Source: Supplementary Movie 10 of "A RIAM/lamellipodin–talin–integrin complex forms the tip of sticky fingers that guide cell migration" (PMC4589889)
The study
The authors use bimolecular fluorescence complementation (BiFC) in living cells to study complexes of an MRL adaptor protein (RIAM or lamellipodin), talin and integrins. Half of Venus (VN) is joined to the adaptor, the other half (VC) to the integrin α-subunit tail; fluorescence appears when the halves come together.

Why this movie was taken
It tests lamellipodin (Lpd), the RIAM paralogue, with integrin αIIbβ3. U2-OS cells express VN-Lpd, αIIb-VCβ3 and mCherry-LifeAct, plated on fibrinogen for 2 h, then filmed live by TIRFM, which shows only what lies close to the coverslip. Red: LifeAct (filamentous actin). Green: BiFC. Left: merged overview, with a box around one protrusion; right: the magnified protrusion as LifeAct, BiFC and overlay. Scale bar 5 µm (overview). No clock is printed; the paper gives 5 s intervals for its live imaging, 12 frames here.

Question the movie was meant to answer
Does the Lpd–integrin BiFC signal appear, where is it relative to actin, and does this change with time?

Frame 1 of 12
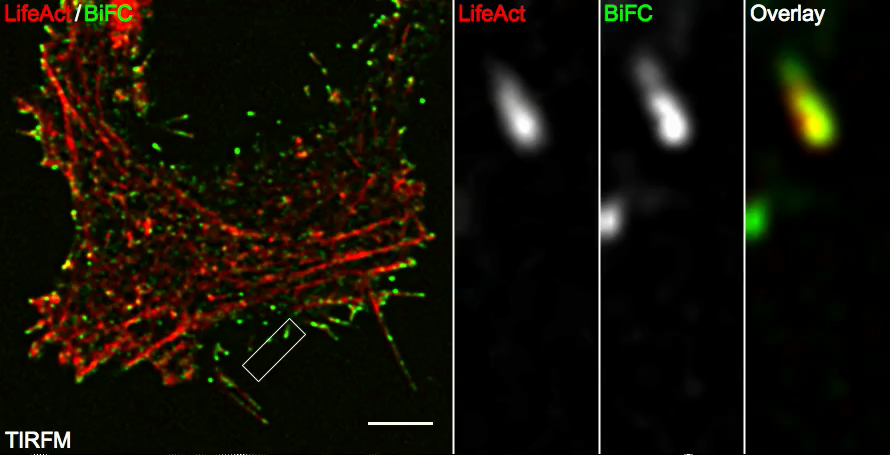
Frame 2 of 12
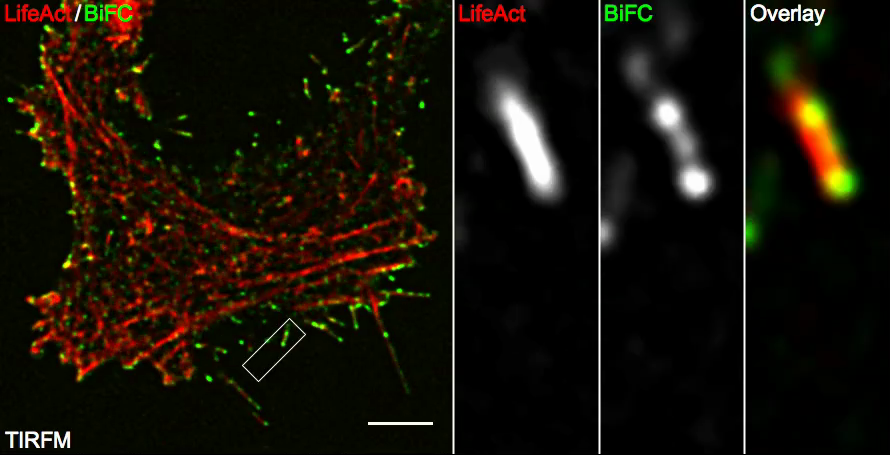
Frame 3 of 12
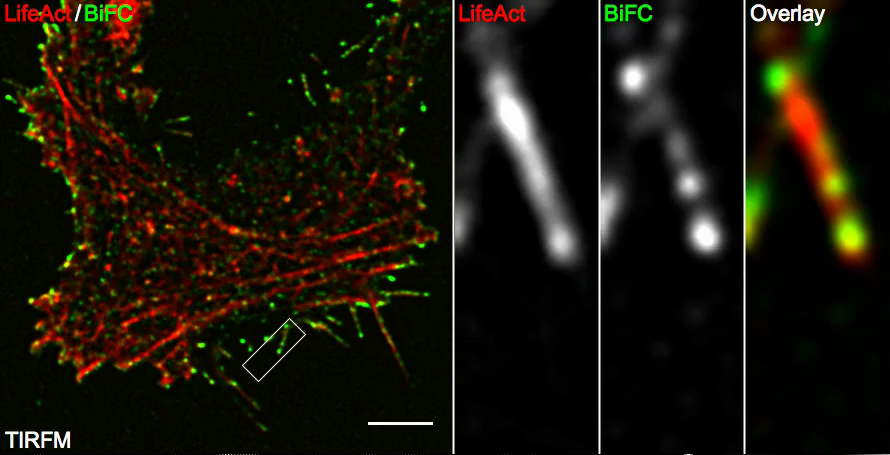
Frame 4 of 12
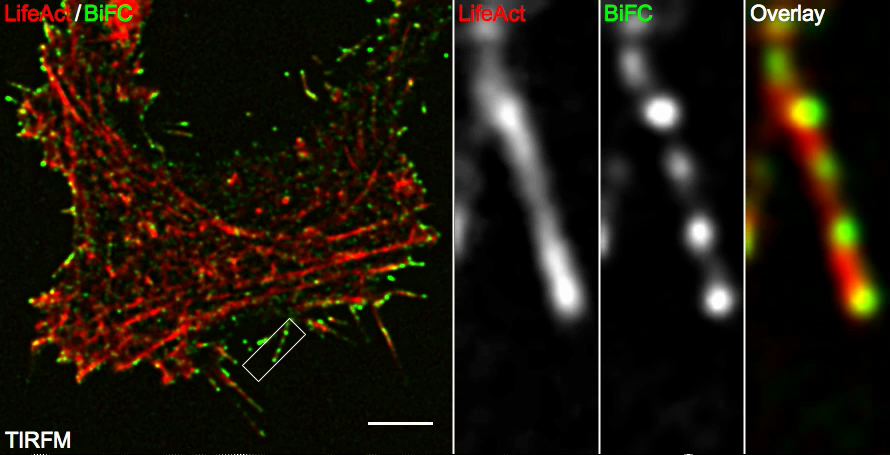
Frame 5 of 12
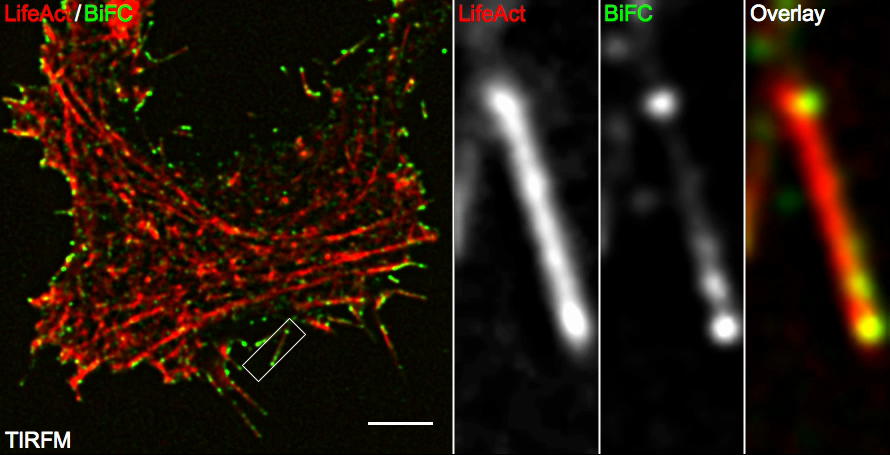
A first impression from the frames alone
The advancing tip may leave a train of lamellipodin–integrin footprints. Frames: during growth, each new frame has a BiFC punctum at or slightly (about 0.1–0.2 µm) cellward of where the tip punctum was one frame earlier. This is clear in frames 2, 3 and 4 and weaker in frame 5, when growth has slowed. The 0.6–0.8 µm spacing of the shaft puncta therefore matches the tip step per frame. The punctum left near the frame 1 tip position appears to become the long-lived base punctum, while the younger ones fade within about two frames. The notes treated each case separately and leaned toward tipward transport; read as a series, the puncta look more like deposits that drift slightly rearward and then disperse. Inference: integrin at the tip may briefly engage fibrinogen, be left behind as the membrane advances, and persist only at the first site. At 5 s sampling the spacing could be stroboscopic, and transport could imitate it.

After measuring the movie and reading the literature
One growing finger leaves spots behind its tip
In one finger of one cell, a spot of the lamellipodin–integrin signal lay where the tip had been five seconds earlier in four of four growth steps, then in neither of the next two; the same cell's other fingers showed it more often than chance, but other movies did not clearly repeat it.

Sticky fingers carry a lamellipodin–talin–integrin complex at their tips. The first reader proposed that one growing finger drops pieces of it at successive tip positions, perhaps where integrin briefly held fibrinogen.

What counts against this comes first. Fast kymographs, unprocessed images and lamellipodin with ligand-defective integrin would decide it; none is available. None of five other movies clearly repeats it. Lpd–α5β1 gives 13 of 28 against 9.6 by chance, and ligand-defective cells 13 of 34 against 9.0, but both score higher when played backwards. Over all ligand-competent movies the forward excess over reversed is not significant (47 of 74 against 23 of 47, p = 0.13). In the magnified fingers of Movies 1 and 8 only one of six and one of four growth steps show an echo.

The core is nevertheless there in this finger. Over frames 1 to 5 the tip advanced 0.70, 0.63, 0.77 and 0.32 µm, and in four of four steps a BiFC bead lay within 0.2 µm of the previous tip position. It then fails in both remaining steps. Blended frames are not the cause. The same cell's other fingers show a bead at the old tip in 27 of 38 outward steps, against 14.5 by chance.

The added claims fare worse. Bead spacing averages 0.71 µm while growing and 0.70 µm when mostly stalled or retracting. The base spot cannot be tied to the first tip, because that place is dim in frame 3. Two beads shift tipward, not rearward, between frames 4 and 5.

Of four beads left behind, one can be followed to frame 8. It keeps its place along the finger to within 0.2 µm while the tip moves on about 1 µm, yet moves about 0.4 µm sideways as the finger swings. On this one bead, I infer attachment to the finger and not to the glass.

Ordinary beading remains nearly as likely as remnants of the tip: all TIRF data had eight deconvolution iterations, which can bead a dim line.

The paper prints this finger in Figure 5c with the beads visible, but marks and discusses only the tip. The nearest published case is β3-integrin clusters formed near filopodium tips that become shaft adhesions over minutes. What may be new is a brief, repeated, finger-bound train, seen in one cell; its cause is untested.

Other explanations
1. Generic beading of the shaft signal, unrelated to tip history, sharpened by processing and matched in a chosen stretch. About 38%. For: eight deconvolution iterations on all TIRF data, which can break a dim line into beads (general knowledge); spacing independent of growth; similar or higher rates on reversal in Movies 9 and 11; no clear repeat. Against: 4/4 with small mismatch and 27/38 against 14.5 in the same cell. Not testable without raw data.

2. Substrate footprints, integrin briefly bound to fibrinogen (the first reader's view). About 10%. For: axial stillness; BiFC-positive tips stain for ligand-bound integrin (anti-LIBS1; text). Against: the lasting bead moved about 0.4 µm sideways with the finger; D119A cells, which cannot bind ligand, have beaded fingers. The needed control, lamellipodin with D119A, does not exist in the paper: Movie 11 uses RIAM in unspread cells, so this is not excluded.

3. Transport toward the tip. About 6%. For: two beads shifted 0.2–0.27 µm tipward between frames 4 and 5. Against: the frame 4–8 bead then stays put while the tip advances. Fast movement between frames is untestable at 5 s.

4. Parts of the finger leaving and entering the TIRF layer. About 5% as the main cause. For: the Figure 1 legend says tips sometimes lift off; signal dims from frame 6. It probably adds to the fading and may hide beads in frames 6–7.

5. Frame blending or compression ghost. Under 1%.

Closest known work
Nearest: PMC4167701 (Hu 2014, opened, passages read). β3-integrin-EGFP clusters form near the tip of a just-extended filopodium and become shaft adhesions, elongating rearward. Same: integrin at a former tip place, then on the shaft. Differs: substrate adhesions lasting minutes, no lamellipodin, no repeated train. Left as possibly new: a repeated, seconds-long, finger-bound train of the lamellipodin complex, shown here only in one cell.

PMC4589889 (source, opened): same finger pictured, beads not discussed.

PMC4543927 (opened in part): Lpd binds filament sides and forms VASP clusters there in vitro.

PMC10022686 (opened in part): lamellipodin follows MYO10 puncta at filopodia tips; MYO10 disperses along the shaft in under 1% of RAPH1-silenced cells. No train in the passages read.

PMC8456781 (opened in part): active integrin at tips, inactive integrin along the shaft.

PMC5651867 (opened in part): integrin-β moves along filopodia to the tip; Arp2/3 at discrete shaft points.

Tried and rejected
Frame blending: no one-frame ghost after 194 vanished spots. Spacing set by growth step: same mean gap when mostly stalled or retracting. Base punctum as the surviving first deposit: interrupted in frame 3, with another candidate source. Rearward drift: two beads shifted tipward instead. Substrate anchoring: disfavoured, on one bead, by the sideways swing. First echo count required signal along the whole line including the old tip place, which favours hits; replaced by a check with a time-reversed control. The D119A result changed with that filter (14/21 to 13/34 forwards), so I do not lean on it. Automatic counts include ambiguous links and treat events as independent. In my first draft I counted Movies 9 and 11 as weak repeats; their reversed rates are higher than forward, so I withdraw that. Movie 7 and the spinning-disk movies were not opened.

